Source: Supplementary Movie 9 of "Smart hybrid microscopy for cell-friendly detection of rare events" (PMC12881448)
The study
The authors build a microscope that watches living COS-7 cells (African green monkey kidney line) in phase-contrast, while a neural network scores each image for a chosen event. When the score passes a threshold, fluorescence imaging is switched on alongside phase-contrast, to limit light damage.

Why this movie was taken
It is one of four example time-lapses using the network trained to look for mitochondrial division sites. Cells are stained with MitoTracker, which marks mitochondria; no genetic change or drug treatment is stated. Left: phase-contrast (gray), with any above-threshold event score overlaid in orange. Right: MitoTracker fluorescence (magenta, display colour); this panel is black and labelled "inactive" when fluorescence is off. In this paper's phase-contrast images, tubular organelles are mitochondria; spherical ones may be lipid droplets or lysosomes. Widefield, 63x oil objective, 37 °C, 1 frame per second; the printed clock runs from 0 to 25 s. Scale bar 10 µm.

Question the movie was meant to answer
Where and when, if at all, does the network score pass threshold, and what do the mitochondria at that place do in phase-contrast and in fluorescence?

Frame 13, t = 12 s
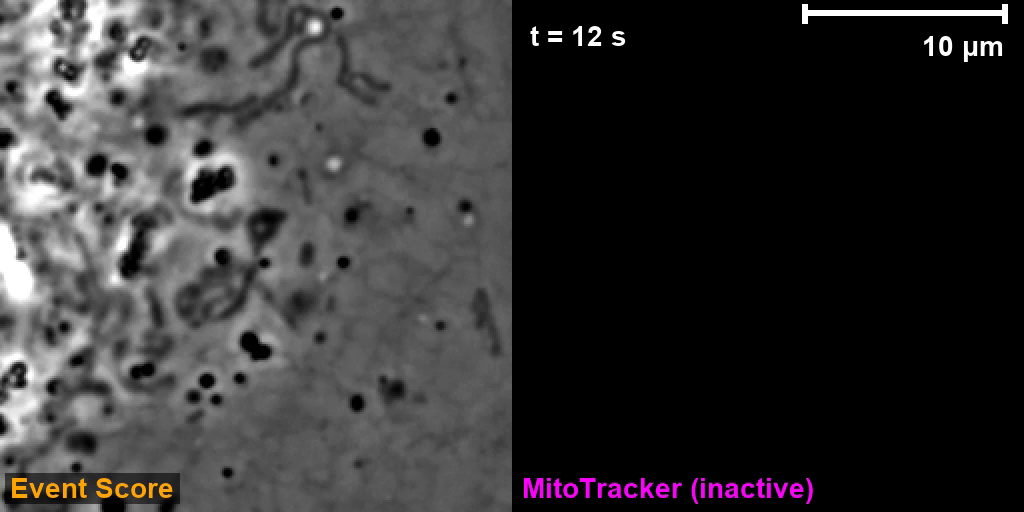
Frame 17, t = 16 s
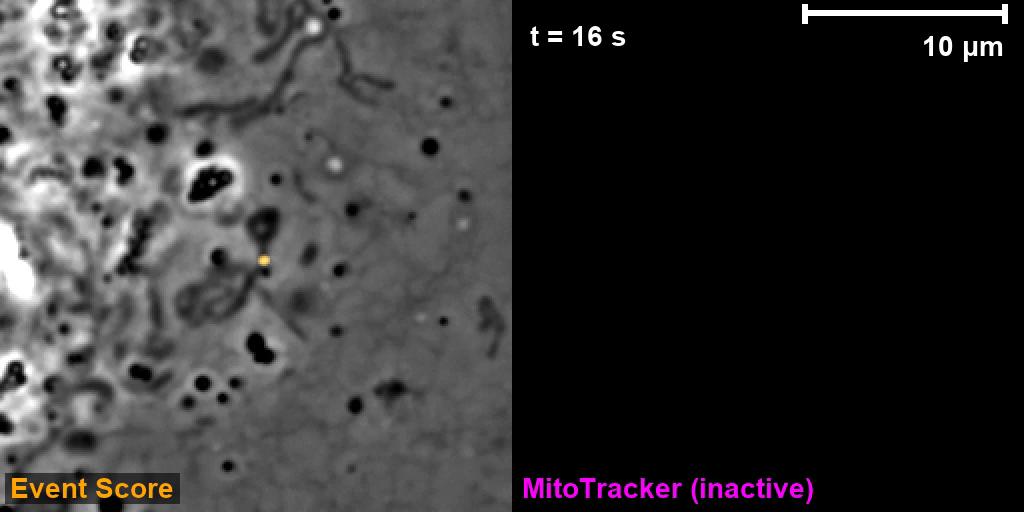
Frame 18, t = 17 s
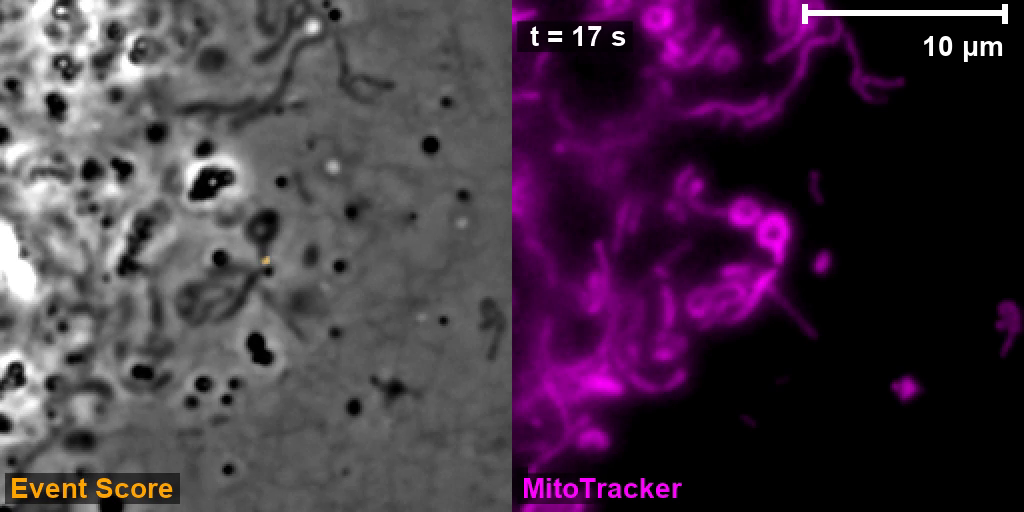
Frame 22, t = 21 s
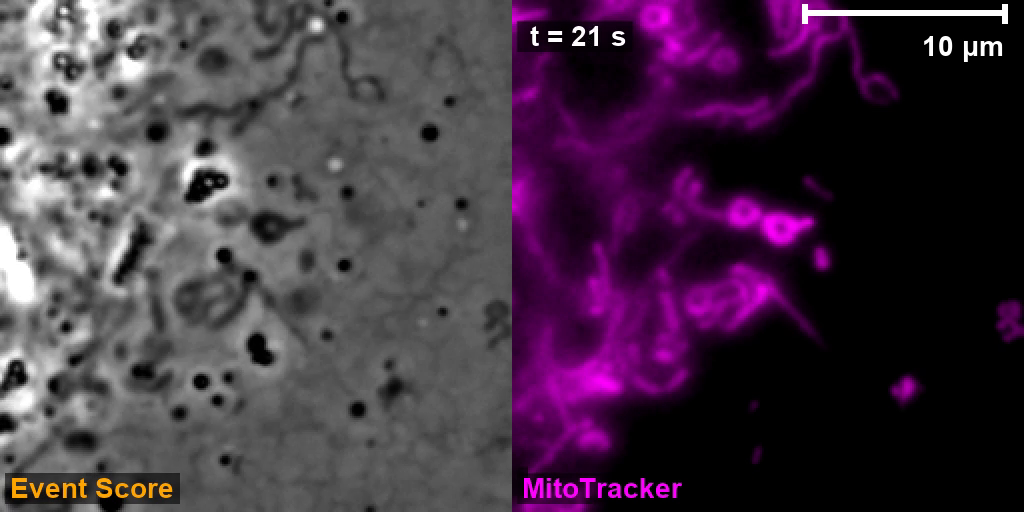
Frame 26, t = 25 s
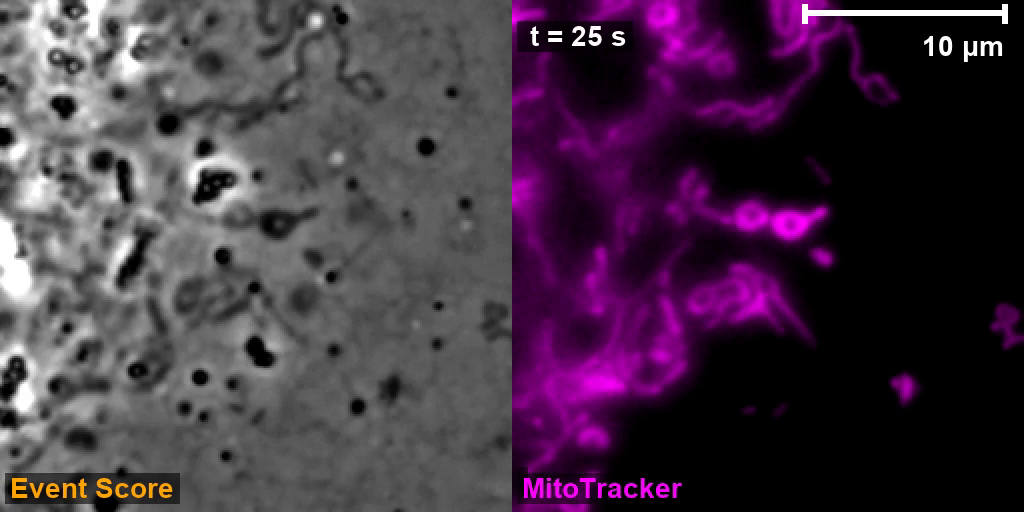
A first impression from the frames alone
After the break, strand, two rings and new point swing into one straight line, as if a stretched chain lost a sideways load. Seen: at 18 s the flagged ring sits off the axis of the second ring, on the side of the tubule that holds it. After the link parts at 18-19 s the ring moves away from the lost partner and outward. By 23-25 s the inner strand, second ring, flagged ring and outward point are almost collinear, and the ring centres look slightly further apart (by eye, about 1.7 to 2 µm). Inference: the flagged ring was a vertex under three pulls (tubule, inner strand, outward tip). Removing one let the rest relax to a line within a few seconds. That makes the movie a natural cut experiment on mitochondrial tension. Established: motors and tethers can pull on mitochondria and pulling can promote constriction. The notes describe the recoil but not the realignment of the whole chain.

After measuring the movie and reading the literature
Mitochondrial ring is tugged outward after a split
In one filmed event, a ring-shaped mitochondrion that broke from its neighbour moved away from the ring beside it and then swung back and forth in step with a drawn-out tip, coming only roughly and briefly into line, which suggests a released side load plus continued pulling, although no force was measured.

This rests on one event, and no force, microtubule or motor was imaged, so the cause is untested.

A ring-shaped mitochondrion sits beside a second ring and is joined by a thin neck to a tangled partner below. In fluorescence the neck fades sharply between 18 and 20 s, while its stump shortens from 1.68 to 0.95 µm. A point then lengthens on the outer side; at 19 s stump and point are visible together, so the point is not the neck swung round.

The first reader saw strand, rings and point swing into one straight line. That is too strong. The chain is straightest at 23-24 s but remains bent by about 27° at the flagged ring, and it loosens again at 25 s. The axis between the rings reverses at 21-22 s and 25 s. Nor is the angle mostly new: in phase-contrast it was already 15-25° at 7-15 s, before a dip to 43° at 18 s. Only the 9-10° reached at 23-24 s goes beyond the earlier range.

What does change at the break is spacing. The ring centres are 1.45-1.69 µm apart in all 20 phase-contrast frames from 0 to 19 s, and 1.87-2.03 µm in all 5 tracked frames from 20 to 24 s. Stage drift is excluded. With the retracting stump, this suggests a lost side load (inference).

After the break the ring follows its tip: over 7 frames the axis angle falls as the tip lengthens (r = -0.97), more than the shared coordinate explains when tip positions are shuffled. Before the break the link is absent in level (r = 0.07) though weakly present in frame-to-frame changes (r = -0.57). So passive straightening alone is unlikely; release plus continued intermittent pulling fits best, at about 60%.

Straightening repeats in 1 of 4 sister movies, by eye: movie 10. Movie 7 is ambiguous; movies 8 and 11 do not show it.

The paper shows this event in Supplementary Figure 8c to about clock 21 s and says daughters typically recoil, without analysing alignment. Supplementary Figure 9 and Fig. 3 show other events. The nearest paper I opened shows pulling that draws out mitochondrial tails, which extend, retract and divide; motor-driven tubules of this sort are known in COS-7 cells. What remains is a small, single example. Many divisions filmed faster, with labelled microtubules and nocodazole, would be needed.

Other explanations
1. Passive relaxation alone of a three-pull vertex (first reader), about 20%. For: step in spacing and largest tip swing within 1-2 s of the break. Against: reversals at 21-22 and 25 s, a second large step at 22-23 s, residual bend of 27-45°, no single relaxation to fit.
2. Ordinary wandering unrelated to the break, about 15%. For: pre-break angle spans 50 to 15°, larger than the post-break change, and 15-25° was held for most of 7-15 s. Against: spacing never reached 1.87 µm in 20 pre-break frames; the stump retracts at the break.
3. Drift, flow, focus or display artefact, about 5%. For: ring edges are soft and ring2 template scores fall to 0.81-0.88 after the break. Against: distant regions are fixed, and both channels agree.

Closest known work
Nearest opened: PMC10998583 (passages): pulling force draws thin tails from mitochondria in COS-7 and other cells, tails extend or retract, force promotes fission, and few spontaneous tubulations occur after nocodazole. Same: pulled tip, extension and retraction, force and fission. Differs: the fission is in the tail; the passages do not describe a neighbouring ring being freed and realigning. It cites Mahecic 2021 on membrane tension governing fission, which I could not find or read.
PMC7478960 (passages): KIF5B-driven tubules rapidly extended and retracted in COS-7. Same: tip behaviour. Differs: no break-and-swing.
PMC12881448 (source): same event and the general recoil.
PMC6013701 and PMC10008531 (abstracts only): motors and cytoskeleton set mitochondrial length and shape; no fission release.
Left as new: the step in ring spacing and the tip-following after a break, in 1 event.

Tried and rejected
Blob-scale centres merged the rings. An exponential fit was not attempted on a twice-reversing series. Phase-contrast neck darkness is contaminated by a droplet and the score overlay, so possible earlier neck gaps at 7-10 s stay unsettled. Movie 10 straightness numbers are rejected because the component merges with other objects before the break. My first statement that movie 7's piece simply bends was wrong: by measurement it bends and later straightens. My first draft also leaned too far against release; the tracked spacing favours it.

